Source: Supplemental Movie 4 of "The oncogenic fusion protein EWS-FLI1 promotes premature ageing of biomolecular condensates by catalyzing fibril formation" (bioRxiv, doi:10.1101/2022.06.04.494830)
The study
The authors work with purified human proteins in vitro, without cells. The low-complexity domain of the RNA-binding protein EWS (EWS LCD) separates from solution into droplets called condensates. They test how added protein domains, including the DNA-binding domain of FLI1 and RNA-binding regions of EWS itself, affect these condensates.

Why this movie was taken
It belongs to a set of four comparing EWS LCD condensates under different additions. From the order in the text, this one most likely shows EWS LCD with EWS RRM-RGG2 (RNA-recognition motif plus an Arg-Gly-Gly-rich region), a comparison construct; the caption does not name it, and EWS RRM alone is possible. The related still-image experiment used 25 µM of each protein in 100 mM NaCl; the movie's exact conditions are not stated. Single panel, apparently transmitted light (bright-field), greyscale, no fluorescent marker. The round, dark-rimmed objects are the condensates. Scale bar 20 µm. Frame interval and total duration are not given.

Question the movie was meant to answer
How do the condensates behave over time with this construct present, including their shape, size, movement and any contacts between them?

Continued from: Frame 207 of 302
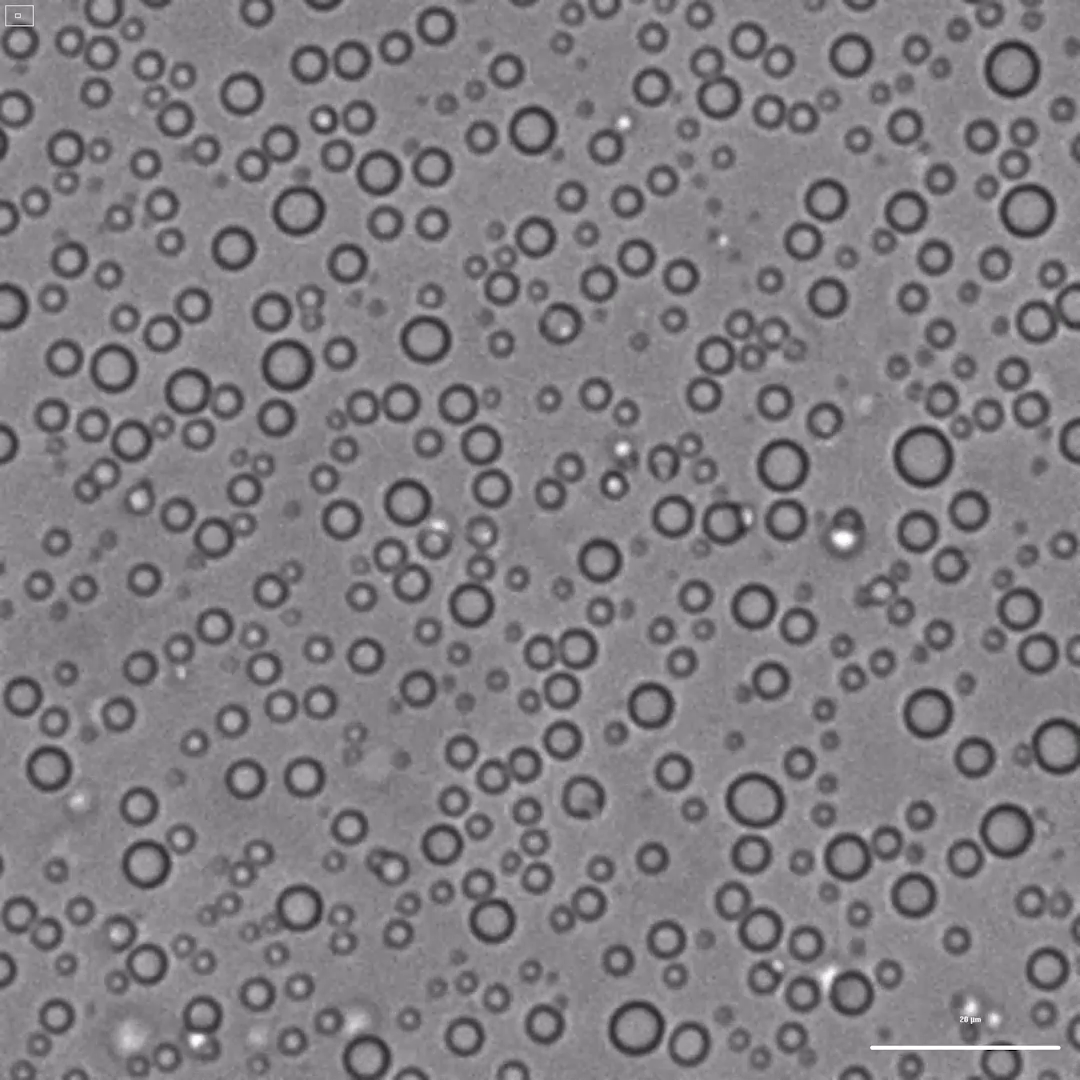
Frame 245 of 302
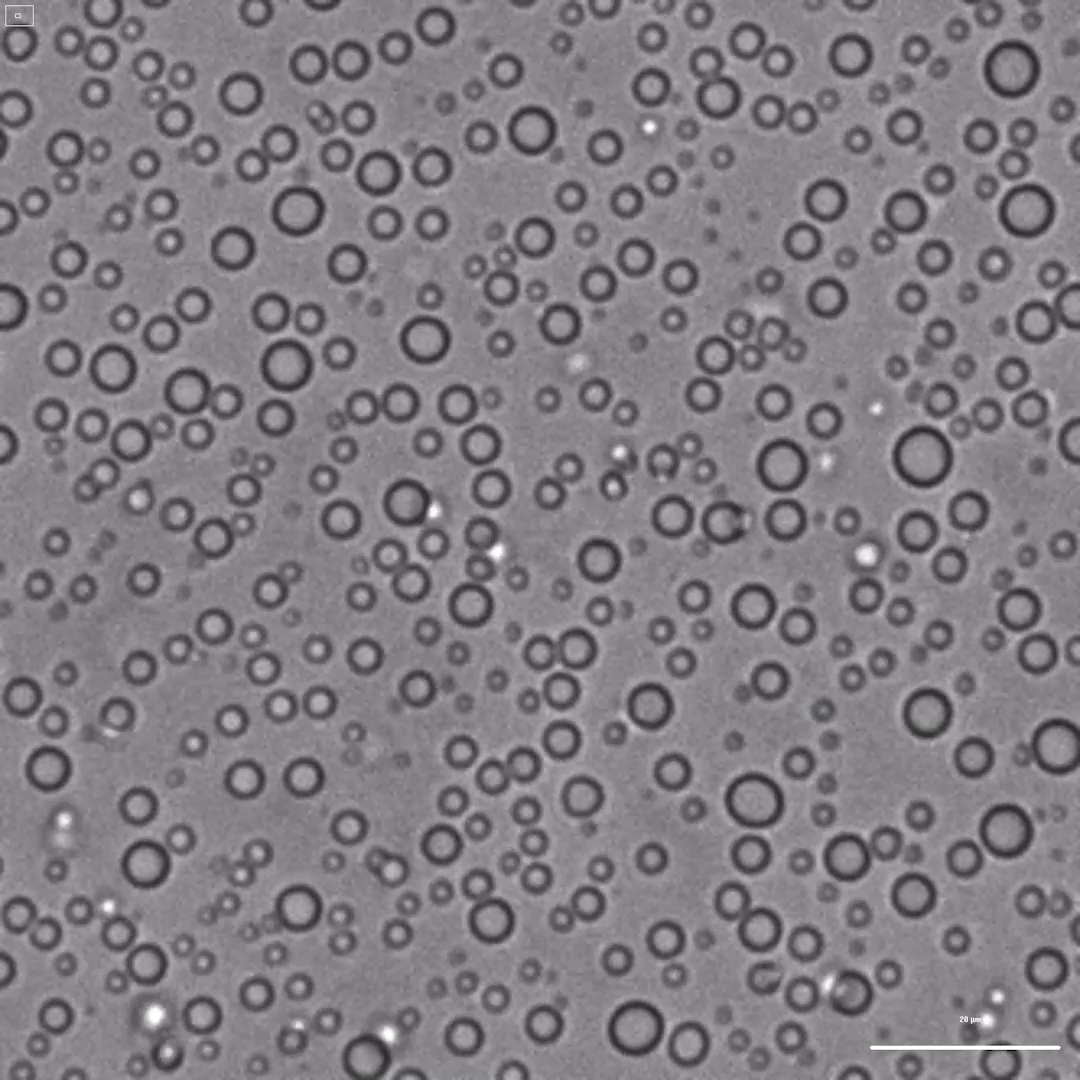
Most contacts from above are proving reversible, while a few end in real coalescence. At right of centre, the large bright body slides off the small condensate beneath it by about frame 226, leaving both intact. Another crosses the rim of a settled condensate just above centre and drifts away. The upper-left compact ring reopens into two offset outlines, closes and opens again, so it is an unfused stack whose upper droplet moves freely on its host.

Fusion still occurs. At upper left, a touching pair 3.1 and 2.4 µm across becomes one ring of 3.6 µm between frames 210 and 211. The larger, bright-centred partner had wandered more than 1 µm, while the smaller stayed within about 0.2 µm, and the product sits where the smaller one was anchored. Right of centre, an irregular overlapping cluster joins at frame 214 and is round by 216, about 30 frames after its members first overlapped. Rounding is again fast once contact succeeds, supporting a barrier to merging rather than stiff interiors.

Below the centre, the roamed-over host is clear, with a small faint body now just beneath it, suggesting departure rather than fusion. New overlaps form near the lower right, while most settled neighbours stay fixed.

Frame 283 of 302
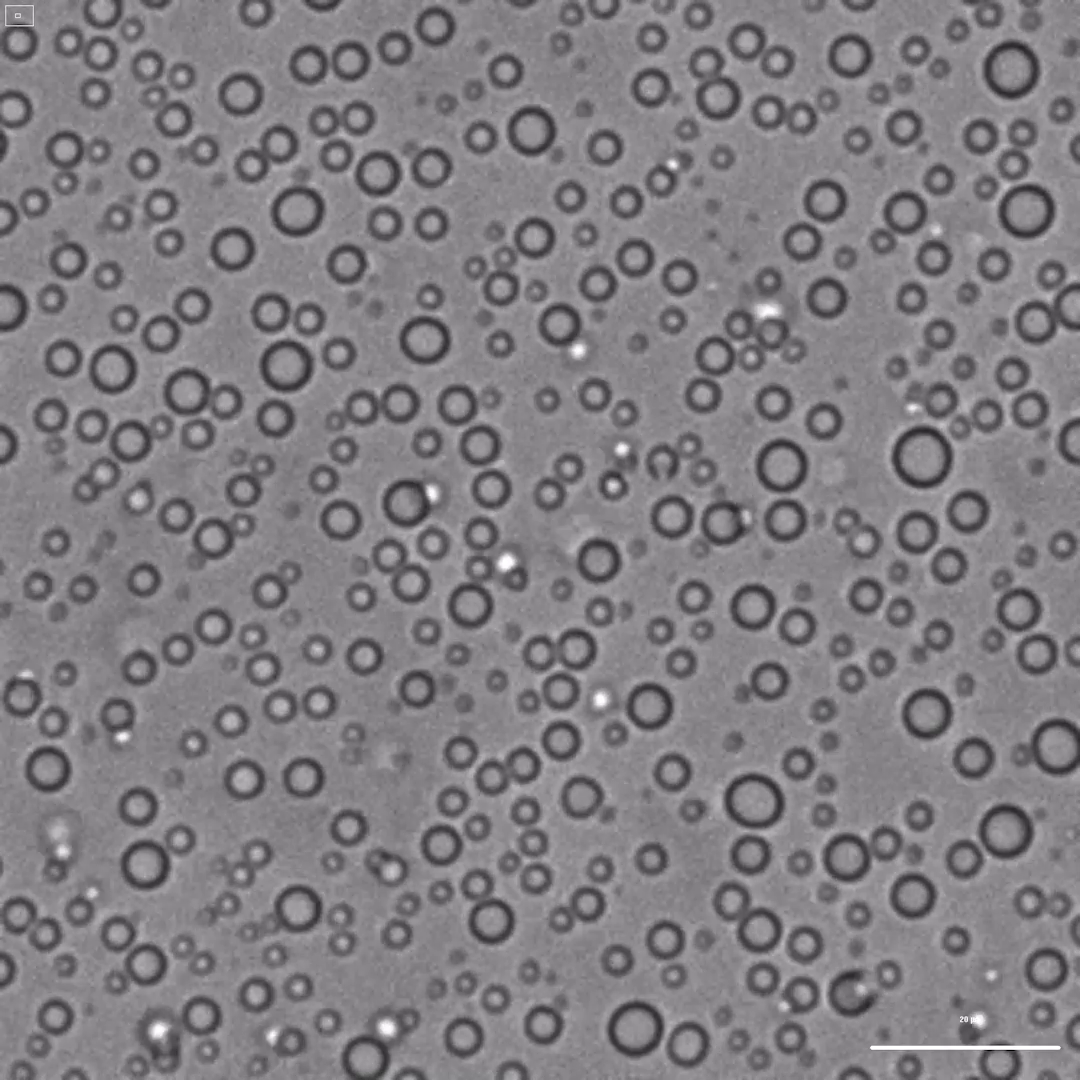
Condensates keep arriving from above and testing contacts, but only one clear merger follows. At upper left, the long-lived stack that had opened and closed repeatedly becomes one round condensate between frames 252 and 253. Its host was 2.9 µm across before the upper body arrived and the product is 3.5 µm at the same place, so the partner was absorbed after about 80 frames of contact. Such a long wait before a one-frame change is strong support for a barrier at the interface.

Right of centre, a bright suspended body dims into a dark-rimmed ring by about frame 264, beside a small neighbour it does not join, so it has probably settled through the focal plane.

At lower right, a bright body moves from the rim of a large condensate to its middle by about frame 258, then sits off-centre toward the far side as an arc. It apparently climbed onto the host and is crossing it without merging, again suggesting a lubricating film. Near it, an arc on a smaller condensate clears because the small body slides off and moves to the next condensate. Another bright body, left of centre, slides from a close pair toward a small neighbour, leaving the pair separate. The settled layer is otherwise nearly unchanged, so fluid cores still coexist with slow, unreliable merging.

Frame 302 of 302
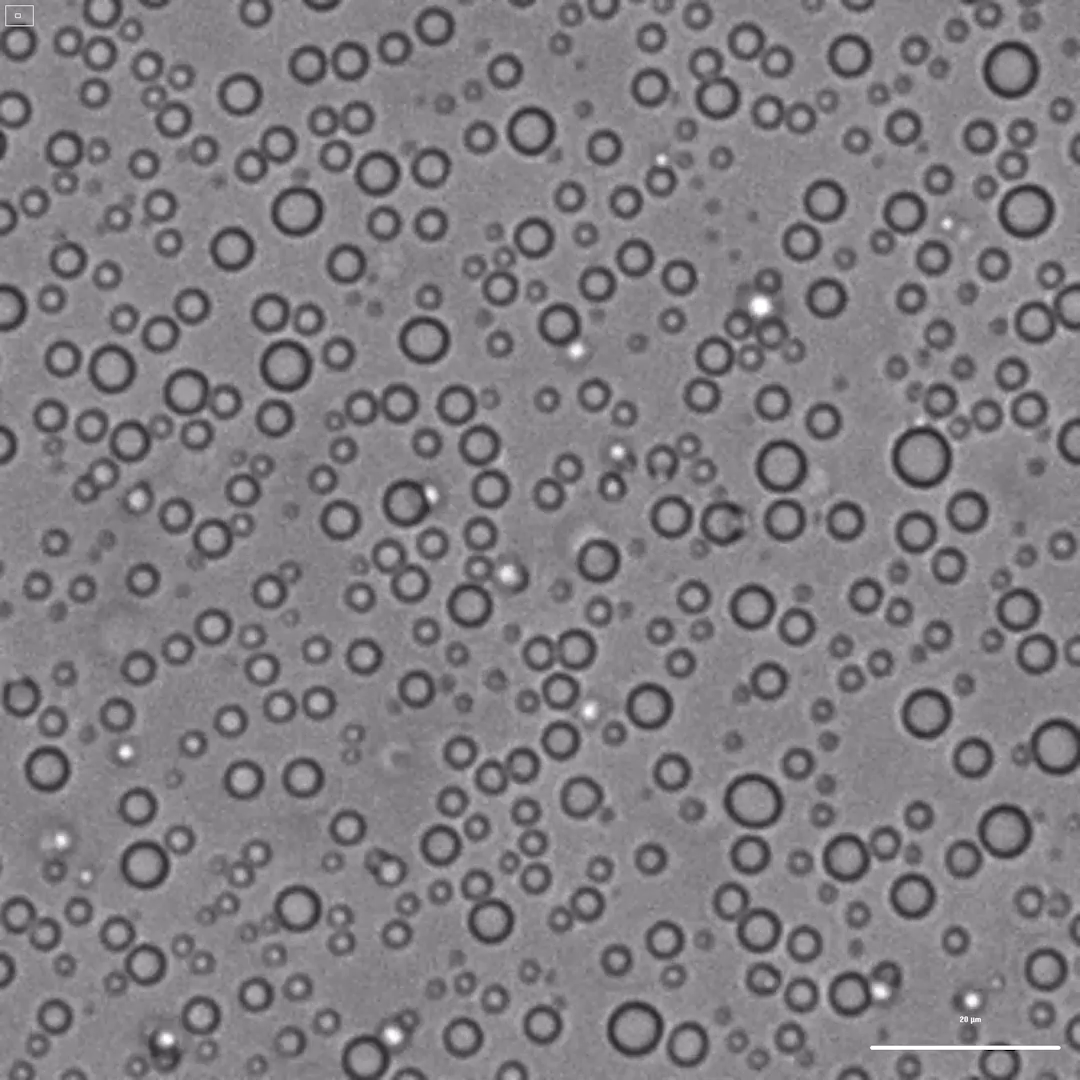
The condensates end the movie still liquid, but most contacts still do not lead to fusion. In the clearest merger so far, a long-standing pair of condensates right of centre, 3.8 and 2.8 µm across, becomes one round ring about 4.4 µm across between frames 294 and 295, close to the pair's combined volume. The larger partner had shifted about 1 µm and slid further over the smaller by about frame 293, while the smaller stayed within 0.1 µm; the merged body sits at the smaller one's position. This fits the larger partner being loosely held or perched and the smaller one anchored to the glass. A slow wait followed by rounding within one frame again points to a barrier at the interface, probably a draining film, rather than a stiff interior.

At lower right, the body on the large condensate completes its crossing: it leaves over the side opposite its entry by about frame 290 and comes to overlap the small condensate next door, leaving its host a complete ring, so that stack never fused. Another bright body moves over a small cluster right of centre at about frame 289 and withdraws. Most settled condensates hold their places: about 84% of those present at the start are still within 0.1 µm of where they began. This movie alone cannot attribute the barrier to the added construct.

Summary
The EWS low-complexity domain, with an unlabelled added construct (most likely RRM-RGG2), forms protein-rich condensates; tyrosine contacts drive phase separation of this domain on its own [PMC10634919]. At frame 1, about 350 mostly round condensates, roughly 1 to 6.5 µm across, already lie in one plane, probably settled on the glass. Apart from a shared drift, about 84% stay within 0.1 µm of their starting place to frame 302, while mobile condensates above and between them keep arriving (for example, around frames 97 and 264). These mobile bodies create most new contacts.

Contacts have mixed outcomes. At least thirteen fuse: around frames 12, 35, 44, 45, 55, 92, 95, 138, 167, 211, 214, 253 and 295. Each becomes one body in about a frame and is round within one or two more; in the pairs measured, the product matches the combined volume. Many more contacts slide, linger or separate, as at frames 66, 103, 160, 226 and 290, and some overlaps persist throughout. The interiors therefore behave as fluids, while surface adhesion and probably a slow-draining film or resistant interface limit merging. No real times are given, so these rates are relative.

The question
The movie answers partly. Settled condensates stay mostly round, nearly immobile and mostly constant in size; mobile ones roam and slide over them. Contacts sometimes end in liquid-like fusion, but most do not. The large oval condensate stays about 10% longer than wide from start to end, perhaps because its edge is pinned. A cleared arc usually means that the upper body slid off; a wider product marks fusion.

The companion movies, whose additions are not named in their files, help. Movie 1 also has persistent oval condensates, stacks that reopen, and occasional fusions, so pinned shapes and delayed merging are not special to this construct. In Movie 3, round condensates fuse side by side, including large ones. In Movie 2, irregular clusters do not round up. The condensates here are the smallest of the round sets (median about 3 µm, against 7 and 5 µm), but conditions may differ. The construct's identity is uncertain and its location unseen.

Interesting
1. Fusion follows long waits. An upper-left stack opened and closed for about 80 frames before fusing at 253. Right of centre, a bright body overlay a small condensate at frame 173, slid off by 226, returned and fused with it at 295. This suggests an interfacial barrier: film drainage, surface charge, or slow exchange of sticker contacts, which arrests merging in simulations [PMC11788481]. Moderate confidence. Pushing droplets together with optical tweezers at different salt concentrations would separate waiting time from relaxation time.

2. Fused bodies sit at the anchored partner's position, whichever is larger. In seven pairs that could be followed, one partner moved about 0.5 to 2 µm and the other 0.2 µm or less; the still one was smaller in three and larger in four. Two anchored neighbours rarely merge, so adhesion may preserve the many-droplet state. Good confidence for the pattern, moderate for glass as its cause. Confocal z-stacks on passivated and untreated glass would test this.

3. Most tiny condensates persist beside large ones. Those under about 1.6 µm lose about 15% of their contrast by the end, against about 2% for the largest. Slow ripening through the dilute phase would do this, but so could a slight focus change. Low confidence. Longer timed imaging, with FRAP on labelled EWS and construct, would measure exchange.

